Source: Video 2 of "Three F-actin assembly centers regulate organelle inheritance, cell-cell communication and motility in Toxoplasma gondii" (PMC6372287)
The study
Toxoplasma relies on three formins (FRM1, FRM2, FRM3) to nucleate and polymerise actin. The authors combine a live F-actin label with disruption or depletion of individual formins and other proteins, to ask which actin filaments and which parasite functions depend on each.

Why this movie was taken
It shows live FRM2/3-KO tachyzoites, which lack both FRM2 and FRM3 but still have FRM1. A matching movie shows RH parasites with all three formins. The parasites stably express an actin chromobody fused to GFP (Cb-GFPTy, green), which binds F-actin; unbound probe can also give a diffuse signal. They were grown for about 24 h in human foreskin fibroblasts on glass-bottom plates, then stimulated with 5 µM BIPPO, a phosphodiesterase inhibitor used to trigger egress from the host cell. Single panel, widefield fluorescence, 100x oil objective. Acquisition is stated as 25 frames per second; playback speed, the exact time of BIPPO addition and the scale are not given. The host cell is not labelled.

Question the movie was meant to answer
Does the F-actin signal change in parasites lacking FRM2 and FRM3 after BIPPO stimulation, and if so, where and when relative to any parasite movement?

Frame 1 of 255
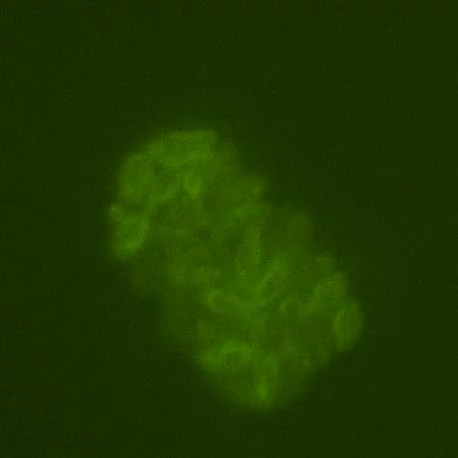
The parasites sit packed and intact inside the host cell, apparently before egress. Each tachyzoite is a polarised, crescent-shaped cell, and the clone grows within a parasitophorous vacuole inside the unlabelled fibroblast.

In other work, the three formins divide the actin labour: FRM1 works at the apical tip, where it makes the filaments that MyoA drives rearward for gliding and invasion; FRM2 works near the Golgi and apicoplast; and FRM3 works toward the basal end and residual body, supporting the network that links sister parasites. BIPPO blocks cGMP breakdown, so protein kinase G activity and calcium rise, micronemes secrete and motility starts. With only FRM1 left, this movie asks whether that signal can still reorganise F-actin, and where.

For now the chromobody is mostly diffuse through the cytoplasm, suggesting much unbound probe, with somewhat stronger signal along some parasite edges and a few small foci. Those foci could be local F-actin, but overlapping cells and out-of-focus widefield light could also produce them. No clear filaments bridge the parasites, as expected without FRM3, though a faint network could be hidden. The cells lie at mixed angles, not in a neat rosette, so most apical and basal poles cannot yet be assigned.

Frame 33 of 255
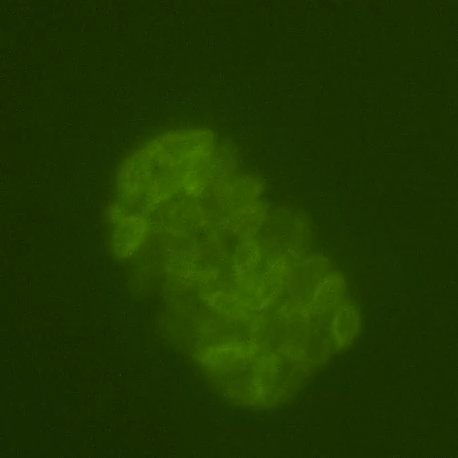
The parasites are still held in the vacuole and egress has not started. No tachyzoite leaves the cluster, whose outer boundary barely changes, and parasites at its margin keep their places. Within it, outlines shift gradually: central parasites become harder to separate, and near one end a curved, ring-like edge flattens into a straighter band. Slight turning or sliding of tightly packed cells could do this, but so could a small focus drift, since different layers of the stack would come into view. I would not yet call it motility.

The chromobody shows no sustained build-up at one pole of any parasite, and the focus at one tip of the cluster fades. That could be a filament patch disassembling, but more likely it is overlapping cells moving or leaving focus, which weakens the case that it was F-actin. If BIPPO is already present, its cGMP and calcium signal has not yet produced a visible F-actin change here; the drug may also not have been added.

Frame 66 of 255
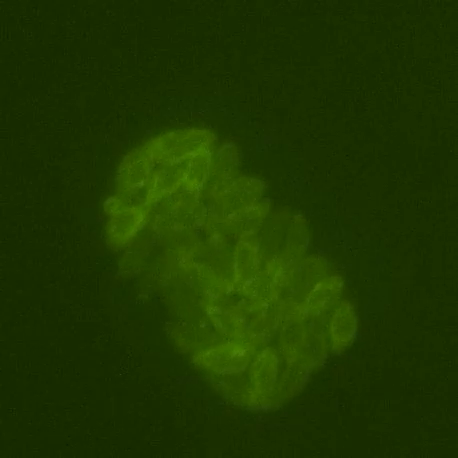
The tachyzoites now appear to be moving within the cluster, though none has left it. A central parasite that lay crosswise swings to a steeper angle while its upright neighbour changes much less, and at one margin a cell shifts along the edge as a small rounded profile emerges beside it. Focus drift alone would not easily turn one cell and spare the next, so the shuffling I left open earlier now looks more like real movement. It could be the first FRM1-dependent motility, triggered through cGMP and calcium, or passive jostling as the vacuole loosens.

The chromobody outlines more parasites as rims, clearest in the marginal cell and the upright central one. Probe binding F-actin in the narrow space beneath the plasma membrane, where MyoA works, would give this pattern, but other cells sharpen too, so better focus probably contributes. One cell shows a brighter spot near one end, but its polarity is unknown, and most parasites show no polar build-up of F-actin.

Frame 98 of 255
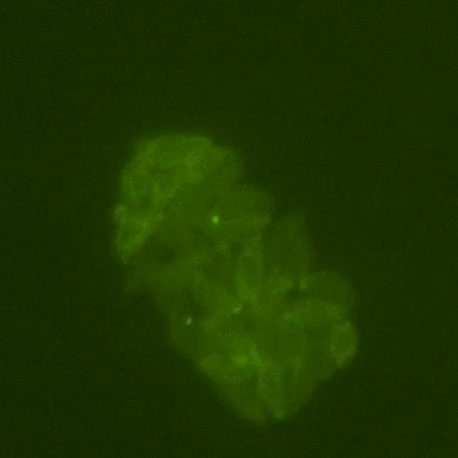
The parasites are now concentrating chromobody into a few compact foci while the group still holds together. The spots arise one after another: a faint one where several parasite ends converge, then, from about frame 84, a stronger one in the upper half that brightens steadily while staying nearly in place, then others near each side of the cluster. If the probe is reporting F-actin, FRM1 alone probably still supports local filament accumulation after stimulation, either by assembly on the spot or by MyoA sweeping filaments to one pole. Some spots lie near cell ends, but I cannot assign apical or basal.

Cortical rims blur late in the interval, so a focus change could be revealing pre-existing spots, although their staggered appearance, and the upper spot's continued brightening while the rims soften, argue against that as the whole explanation. Parasites on one flank shift and a gap opens beside a focus, but none escapes. The foci thus precede visible egress, though not the earlier subtle shuffling.

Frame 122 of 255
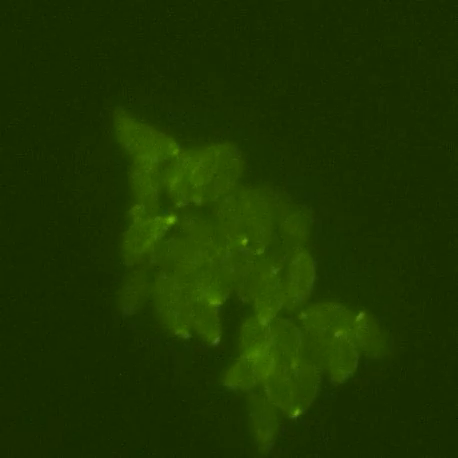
The parasites are now moving apart, and the F-actin foci travel with them at their ends, mostly the ends facing back into the group. Near the converging spots a small gap opens first, then widens quickly late in the interval, leaving several bright ends on its border. At three edges, tachyzoites push outward. The one farthest out leads with a tapered tip and carries a focus at its trailing end; a flank parasite does much the same.

If they are gliding apex-first, these foci are basal. FRM1 filaments swept rearward by MyoA could then pile up there without FRM2 or FRM3; in other work on extracellular parasites, BIPPO gathers F-actin at the basal end but fails to do so without MyoA (PMC6893294). One focus sits on an outward-facing tip where two neighbouring parasites meet, so neither its owner nor its polarity is clear.

Foci staying on individual cell ends further weakens the focus-drift explanation. Several preceded this dispersal, while others brightened during it. Egress is probably beginning, but with the host unlabelled, crossing of its membrane cannot be seen.

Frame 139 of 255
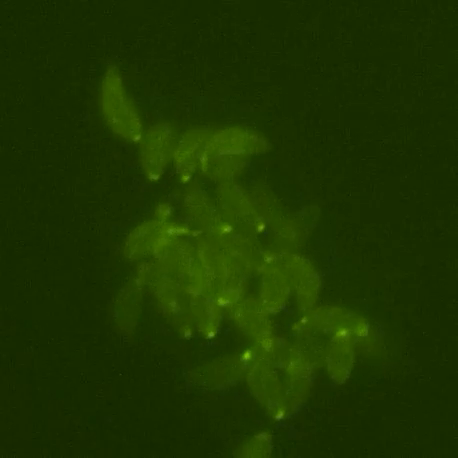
The parasites are now dispersing in several directions, and F-actin is gathered at the trailing end of most cells whose movement can be followed. The lead tachyzoite glides clear, tapered tip first, with only a small focus at its rear. Behind it, a row of parasites separates from the main group, and distinct foci sharpen on their inward-facing ends as they pull away. Near the opposite side, one parasite slides outward with a bright focus behind it.

This strengthens the basal reading: FRM1 filaments, probably carried rearward by MyoA, can accumulate there without FRM2 or FRM3. A large focus is not obviously required, since the lead cell's is weak and the parasite leaving the field shows no strong one.

One flank parasite's compact focus stretches into a thin tail pointing inward, while its body hardly advances. It could be an F-actin-rich extension or a membrane tether still attached to neighbours. The outward-facing focus stays put where two parasites taper together, now spreading apart into a V, so polarity there remains unresolved.

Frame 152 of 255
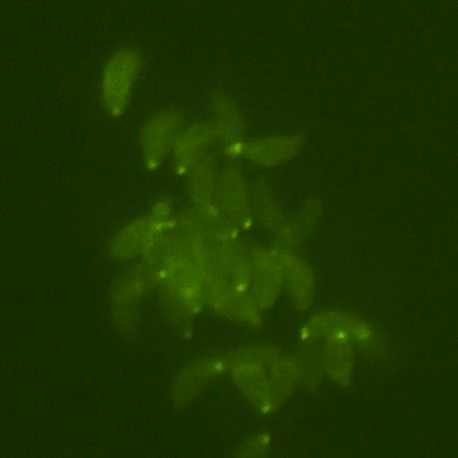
The dispersing parasites keep compacting F-actin at their trailing ends, and one does so as it sets off. On the upper side, a tachyzoite with only a weak streak on its inner side slides outward, tapered end first, as chromobody condenses into a bright focus behind it. A faint neighbour emerging there could contribute to that spot. FRM1 filaments swept rearward by MyoA would explain this, though local assembly is also possible.

Two foci on the lower side of the main cluster shift steadily inward. Those cells are probably gliding through the group with the focus behind, so "trailing" describes its place better than "facing inward". The parasite at the field edge, which I said lacked a strong focus, now shows a distinct one at its rear.

The flank parasite's thin tail shortens as its body edges outward, suggesting a transient extension or a tether releasing. A gap separates the lower parasites, while the lead cell reorients with modest advance.

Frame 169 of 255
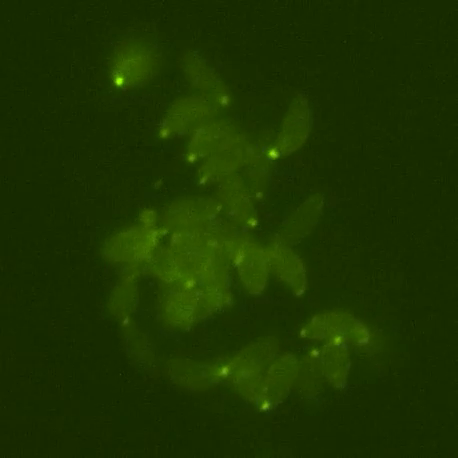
The parasites keep egressing with F-actin held at the rear, and the lead tachyzoite now builds a strong focus there, about fourfold brighter against its surroundings, as it moves on. This revises my suggestion that its weak focus showed a large one was unnecessary. Its body blurs, probably as it tilts out of the focal plane, so part of the brightening may be its rear coming into focus.

On the upper side, the bright focus stays with the outward-moving tachyzoite as that cell swings onto a new heading. Its faint neighbour leaves with a smaller focus of its own, so each parasite makes a separate accumulation. The row behind advances with foci trailing, as expected if FRM1-derived filaments are carried rearward.

On the flank, a second parasite slides out from beside or beneath the one at the edge. The two overlap at first, then draw out into a narrow, curved chain, with a small focus at the junction that forms the rear of the outer cell. The field-edge parasite exits, while several lower parasites barely advance despite bright foci, so accumulation alone does not ensure rapid movement.

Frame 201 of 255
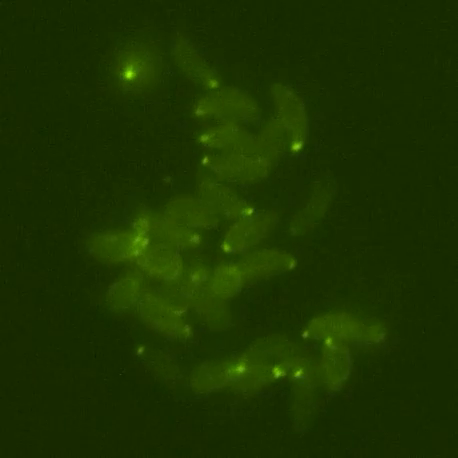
The parasites are still gliding apart, and where neighbours separate, the F-actin focus stays behind the moving body. On the flank, the outer parasite slides away with the focus at its rear, while its neighbour stays. The row advances in parallel, each focus trailing, and the upper-side tachyzoite bends into a curved path.

Within the main cluster, a parasite moves outward as a focus appears at its rear end and a spot near its opposite end fades. FRM1 filaments relocating rearward, probably by MyoA, would look like this, but the first spot could belong to a neighbour. The outward-facing focus where two lower parasites met now moves inward behind a pivoting body, which favours that focus also being basal, although overlap leaves unclear which of the two cells carries it. A dimmer parasite beside them slides outward with its own focus trailing.

Accumulation still does not set speed: the lead cell, now nearly end-on, has a strong focus but barely advances, while one dim parasite moves outward with no clear focus.

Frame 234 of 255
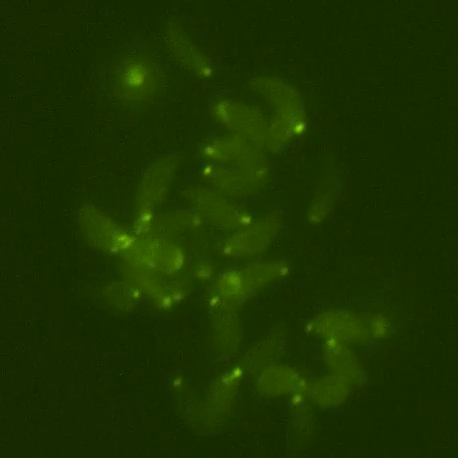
The tachyzoites are still gliding out, and a shared F-actin clump now resolves into separate rear foci. On the flank, where one irregular patch sat among several cells, one parasite swings to a new heading while a neighbour slides out beside it. The patch draws apart into a focus behind each, with fainter material between. Splitting a common mass is possible, but closely packed basal ends pulling apart would look the same.

From the lower main cluster, another parasite emerges as a small focus follows and sharpens at its rear. FRM1 filaments compacting there during motility, probably through MyoA, remain the simplest reading. The dim parasite I described as lacking a focus now shows a modest one at its trailing end, so it was not a clear exception, though it may simply have come into focus.

Accumulation can also be lost. In the lower group, the focus that moved inward comes to lie against its dim neighbour's focus, then loses about two thirds of its contrast while the bodies there barely move and stay equally sharp and the adjacent focus remains bright. Filaments disassembling or dispersing would explain this, though a tilt of that cell end is possible. The upper-side cell keeps curving with its bright focus behind, while the lead cell barely advances as its focus blurs, probably by leaving the focal plane rather than disassembling.

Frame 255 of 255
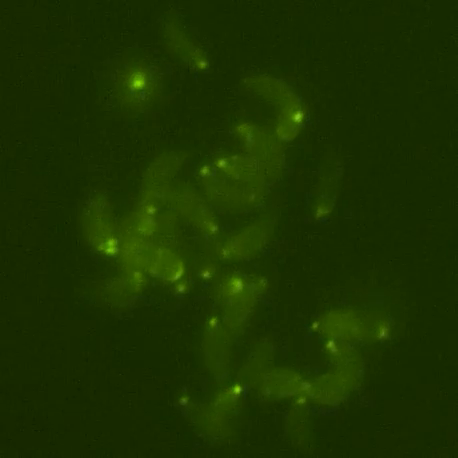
The tachyzoites keep gliding with F-actin held at their rears as the movie ends. A central parasite slides tapered end first across the cluster, its focus following, and a lower one advances the same way; two of the row's three move on while the third stalls. The lead cell's focus sharpens again, supporting focal-plane drift rather than disassembly.

On the flank, the pivoting parasite pulls clear of the group, and its accumulation resolves into several adjacent puncta, so "one focus per cell" was too simple. Its neighbour leaves a faint patch behind its focus, perhaps shed material or another cell. Within the cluster, one cell end carries a broad curved cap instead of a spot. A rounded profile behind the upper-side cell's focus could be its own rear or a neighbour.

Basal F-actin accumulation therefore does not require FRM2 or FRM3. FRM1 filaments swept rearward by MyoA remain likely, but local assembly is not excluded.

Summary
*Toxoplasma* tachyzoites glide when cGMP and calcium signalling activates the MyoA motor; in other work, FRM1 supplies the actin that MyoA drives rearward. Times are frame numbers because real intervals are uncertain. At frame 1, parasites lacking FRM2 and FRM3 were packed together, with mostly diffuse chromobody and some edge signal. By frame 33 there was no clear response. By frame 66 some cells turned, probably actively, though jostling was possible. From about frame 84 compact foci appeared, several by frame 98, while the group stayed together. Between frames 98 and 122 the cluster opened, and by frame 139 parasites were gliding out, many tapered end first with a focus behind. From frames 152 to 255 more cells dispersed; most foci stayed at their rears and some strengthened or appeared during movement, but one in the lower group faded. FRM1-made filaments swept rearward by MyoA probably explain this: in other work on extracellular parasites, BIPPO gathers F-actin basally and fails to without MyoA (PMC6893294). Local assembly would look similar here. Host membrane crossing could not be seen.

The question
Yes: the F-actin signal changes from largely diffuse to compact foci, mostly at the rear, presumed basal, end. The movie answers where fairly clearly (frames 139, 201 and 255) and when only partly. Foci appear from about frame 84, before obvious dispersal at frame 122, but after subtle shuffling at frame 66; others form or brighten during movement. So FRM2 and FRM3 are not required for rear accumulation. The matching RH movie likewise shows compact foci before its clusters disperse and at cell ends afterwards. The movie cannot tie onset to BIPPO, whose addition time is unknown, nor show whether the response is weaker or slower than in RH parasites. Polarity is inferred from movement and shape, and focus changes make intensities unreliable.

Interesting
1. Rear accumulation does not track speed and need not last. Several nearly stationary parasites hold strong foci at frames 201 and 255, and across 38 foci followed for at least 25 frames, contrast and net displacement show no clear relation. Accumulation may reflect rearward flow without effective substrate adhesion. One focus in the lower group lost about two thirds of its contrast between frames 201 and 234 while the cells there stayed equally sharp. Moderately sure. Test: track focus intensity against speed on substrates of different adhesiveness, with and without MyoA.

2. The accumulation varies in form. At frame 255 one cell has adjacent puncta and another a curved cap. These could be stages of compaction or separate anchoring sites at the basal complex; in another movie of the same mutant, a curved cap condenses into a compact spot, which favours compaction. Fairly sure of the shapes, less sure of the meaning; overlapping cells could contribute. Test: fast super-resolution imaging with a basal-complex marker, and photobleaching to separate delivery from local assembly.

3. The lead parasite appears to stand upright: by frame 201 it is a bright focus in a diffuse halo, barely advancing. It might be attached by its rear, as in twirling known from other work, but no rotation is resolved. Low confidence. Test: fast three-dimensional imaging with an apical marker.

